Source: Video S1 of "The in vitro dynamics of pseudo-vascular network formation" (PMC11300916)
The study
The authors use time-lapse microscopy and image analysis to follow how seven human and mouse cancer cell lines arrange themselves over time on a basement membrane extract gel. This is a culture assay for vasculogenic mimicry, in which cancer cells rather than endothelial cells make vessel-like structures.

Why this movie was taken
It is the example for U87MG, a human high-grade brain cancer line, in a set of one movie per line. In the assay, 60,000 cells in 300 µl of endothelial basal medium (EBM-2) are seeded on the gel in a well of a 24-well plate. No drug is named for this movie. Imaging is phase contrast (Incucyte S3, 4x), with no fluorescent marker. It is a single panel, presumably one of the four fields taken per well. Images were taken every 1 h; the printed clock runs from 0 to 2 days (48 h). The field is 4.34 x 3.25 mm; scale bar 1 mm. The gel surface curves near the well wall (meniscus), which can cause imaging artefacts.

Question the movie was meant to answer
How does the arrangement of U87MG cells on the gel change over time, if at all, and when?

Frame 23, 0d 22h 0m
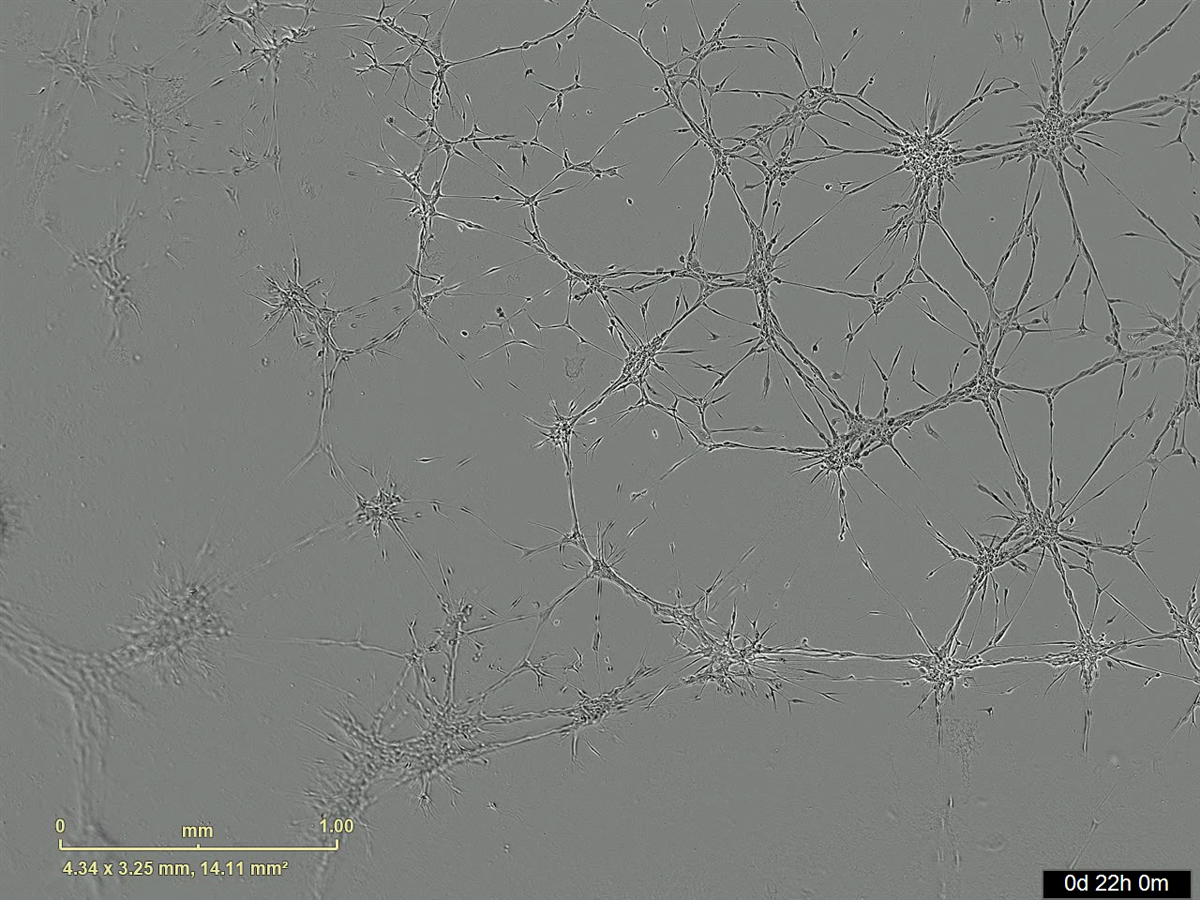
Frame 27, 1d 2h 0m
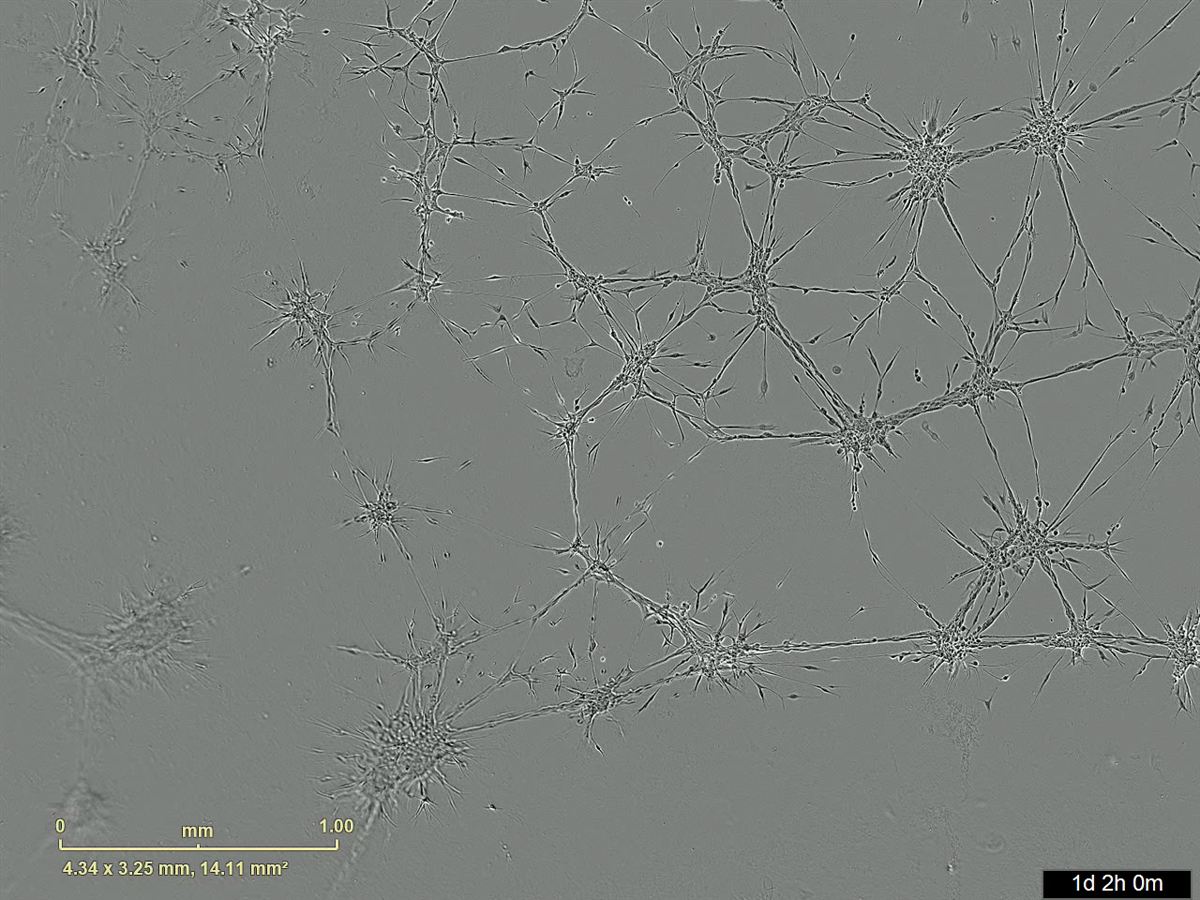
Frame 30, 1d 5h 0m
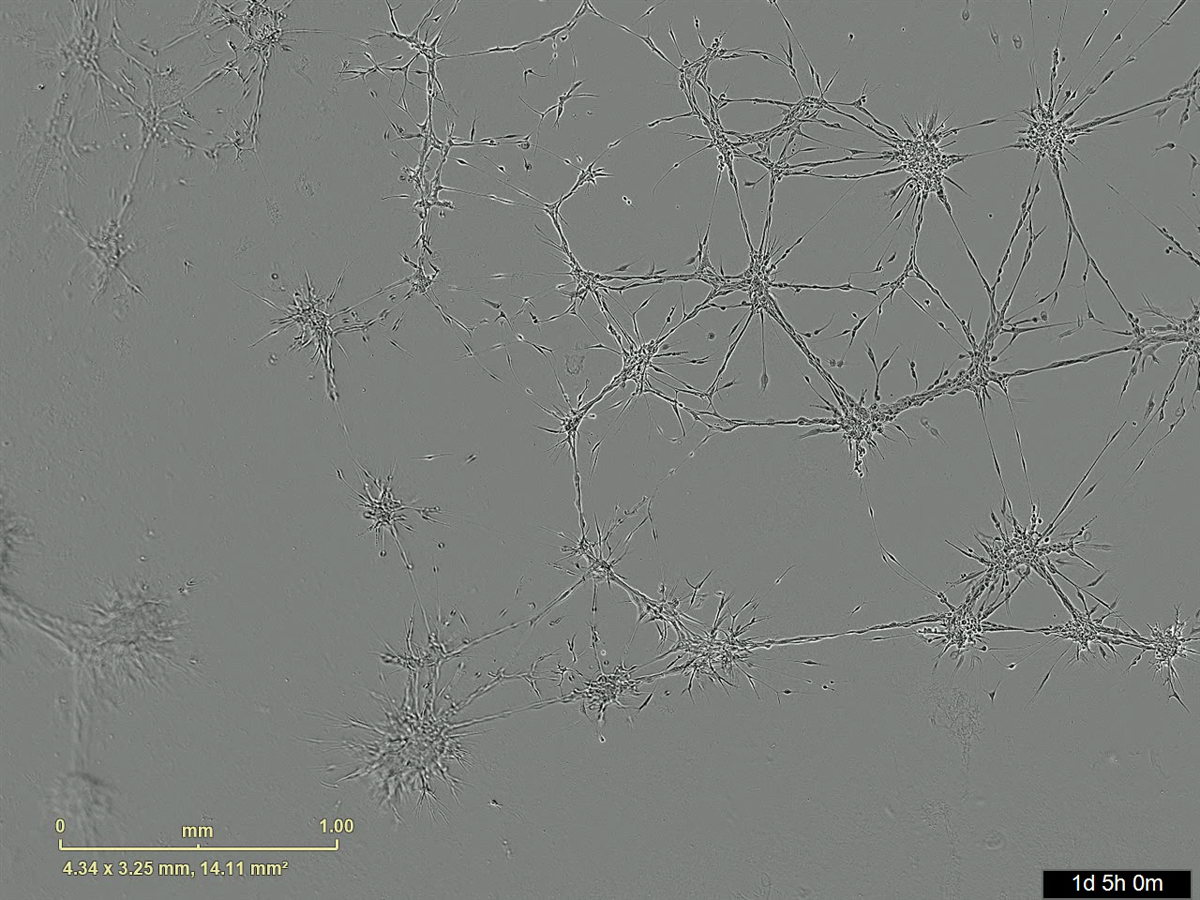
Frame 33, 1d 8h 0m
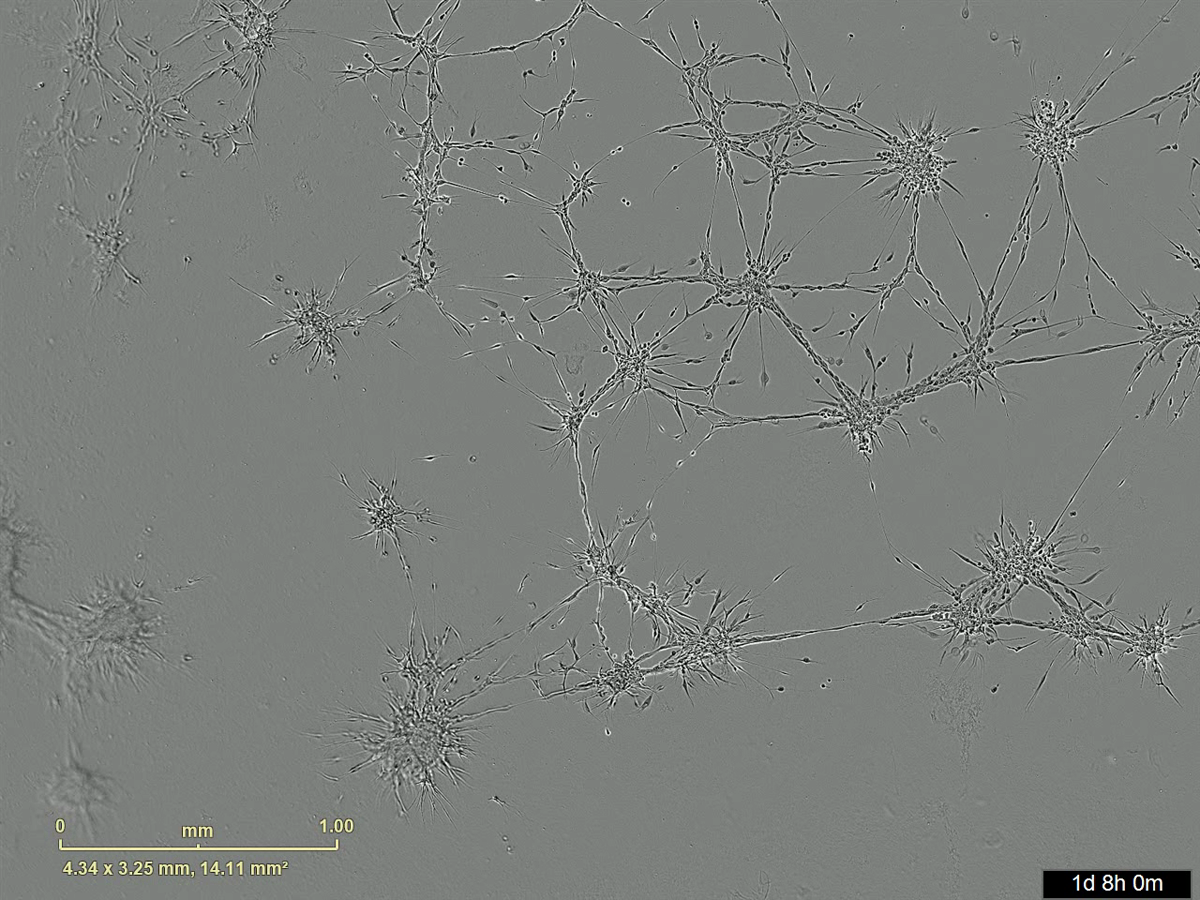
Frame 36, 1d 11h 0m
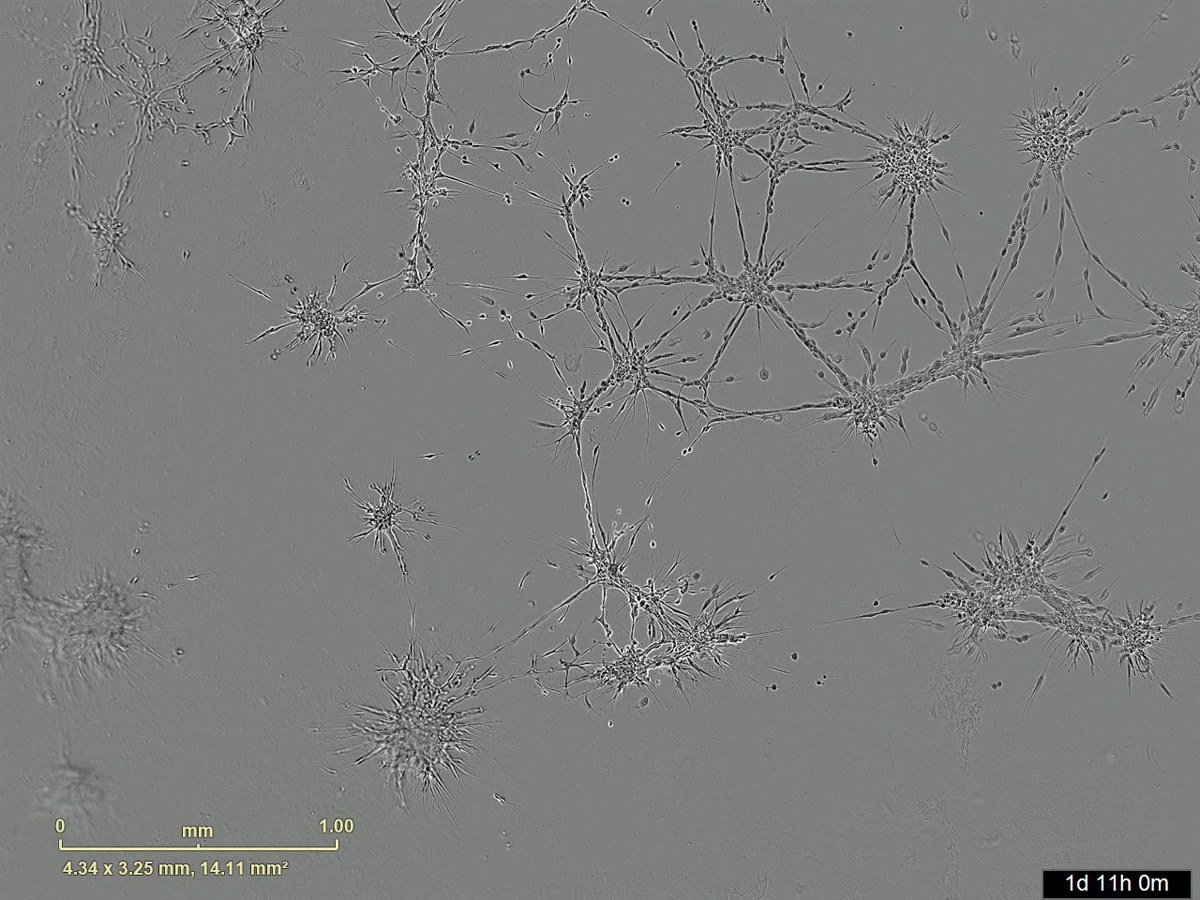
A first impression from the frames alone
A teardrop cell sits far from its hub on one very long, straight process, loses the process, and stays where it was. Seen: from about 21 h a single teardrop-shaped body lies in the clearing, joined to the hub above by a thin straight line of very roughly 0.2 mm or more, many cell-body lengths. The body hardly moves for over 12 h while nearby hubs and cords contract. The line fades at about 1d 10h to 1d 14h, and the body neither recoils nor is reeled in; it remains as a blurred oval to 48 h. Known: gliomas in brain can extend long, persistent membrane processes (tumour microtubes). Inference: this could be a comparable stable protrusion, a retraction fibre left as the hub moved, or a strained gel fibre. A process that persists without drawing the cell in contrasts with the pulling that dominates elsewhere.

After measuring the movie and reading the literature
Stranded glioma cell rounds up, possibly divides
A brain cancer cell is left on a long thread as its neighbouring clump pulls away, then rounds up with the thread still attached and becomes two round bodies, possibly by dividing, so the thread is better read as a trail left by the moving clump than as a stable extension the cell grew.

What cannot be tested comes first. There is no nuclear, membrane or cytoskeletal label and only hourly frames, so neither division nor the nature of the thread can be proven from this movie.

What is seen concerns one U87MG cell. It lies in a clearing below a contracting hub, joined to it by a thin line well above background. The line was not long at first: about 70 um at frame 22, 188 um at frame 30 and 212 um at frame 35. Meanwhile the hub edge retreated 159 um and the body top moved about 4 px. The length is therefore the path the hub retreated along, one of the first reader's own refutation criteria for a stable protrusion. A trailing process or retraction fibre is the simplest reading; a gel fibre, or a second cell in the hub-side part, remains possible. The absence of recoil carries little weight, because the hub had already stopped.

The first reader missed what followed. The cell rounds in place over about four hours with the line still attached (eccentricity 0.89 to 0.53). After one defocused frame there are two touching round bodies, which stay to 48 h. The line fades from the start of rounding. The "blurred oval" is this pair.

Division is favoured only modestly (55%). Each lobe has roughly half the parent volume, and no second body was nearby before. Of seven isolated cells measured, three became pairs and four did not. An early impression that pairs form along the process failed: it holds in one of three. Also against division are slow rounding, no respreading, a fragment on cell D's thread, three bodies in a row at cell I in frame 37, and all three measured pairs first appearing within frames 37-39. Death or abortive division is the main rival (30%).

Elsewhere, one 4T1 cell is a weak partial match; none was seen in the MDA-MB-231 and B16-F10 crops examined.

The source paper analyses networks, not single cells. Figures 2, 5, S1, S2 and the U87MG page of S3 show nothing of this event. The nearest paper opened, PMC4872764, already cites fibroblasts in fibrin that round and divide with long protrusions attached; U87 threads stretched by moving cells are also known (PMC10931022). What is left is a possible U87MG example in a retracting network: an ordinary, modestly interesting case.

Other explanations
(1) Rounding and death or abortive division, splitting into two bodies: 30%. For: 4 of 7 isolated cells do not pair, D carries a fragment, I shows three bodies at frame 37, no respreading; EBM-2 reduces growth of most plotted lines (no U87MG curve). Against: two similar smooth bodies in T, stable for 10 h.
(2) A second cell arriving or emerging: 10%. For: 1-2 h gap and one defocused frame. Against: empty surroundings before.
(3) Other or unresolved: 5%.
About the line itself: (4) stable, actively grown tumour-microtube-like process, 5%: length follows the hub. Absence of recoil does not discriminate, because the hub had already stopped (edge y 312-322 from frame 33). (5) Strained gel fibre, 10%: cannot be excluded without a label; the line tapers into the body and fades with rounding. (6) Several cells end to end: about 30% for the hub-side part, where a dark spike remains after frame 39; the 30 px next to the body show no second body.
(7) Focus artefact: explains some blur and frame 38, not two lobes in frames 39-49.

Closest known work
Nearest: PMC4872764 (passages opened): cells in 3D collagen divide along the long axis, over 95-99% withdrawing protrusions first; it also cites 3T3 fibroblasts in fibrin that keep long protrusions while the body rounds and divides. Same: rounded division with a long process kept. New at most: a U87MG candidate on a basement membrane gel, with a process lengthened by network retreat, unlabelled and without an orientation rule.
PMC7619237 (passages opened): protrusive endothelial cells keep processes through mitosis, often without rounding and with unequal daughters; here the body rounds and lobes are similar.
PMC10931022 (passages opened): U87 nanotubes, mean 44 um, maximum 189 um, mean lifetime 88 min, stretched as cells move; here up to 212 um, over 12 h and visible at 4x.
Abstract openings only: PMC7614879, PMC7521479, PMC4910015 (retraction fibres and division axis); PMC5290330 (radial glia keep the basal fibre); PMC6627137 (glioblastoma on Matrigel).

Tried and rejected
First crop was the wrong clearing. Stable tumour microtube: not needed, length follows the hub. Drift: whole-frame registration jitter 1-4 px; debris dot crept 12 px, so small body shifts may be gel movement. Division along the process as a rule: failed, 1 of 3 pairs. Pairing as the general fate of isolated cells: failed, 3 of 7. Frame-38 disturbance as cause: unlikely since B and I are paired at 37, but not excluded for T. Automatic segmentation at the threshold used failed in many frames for the small cells E, G, I and B, so their fates are read by eye. Search for the fibrin division paper did not return it.

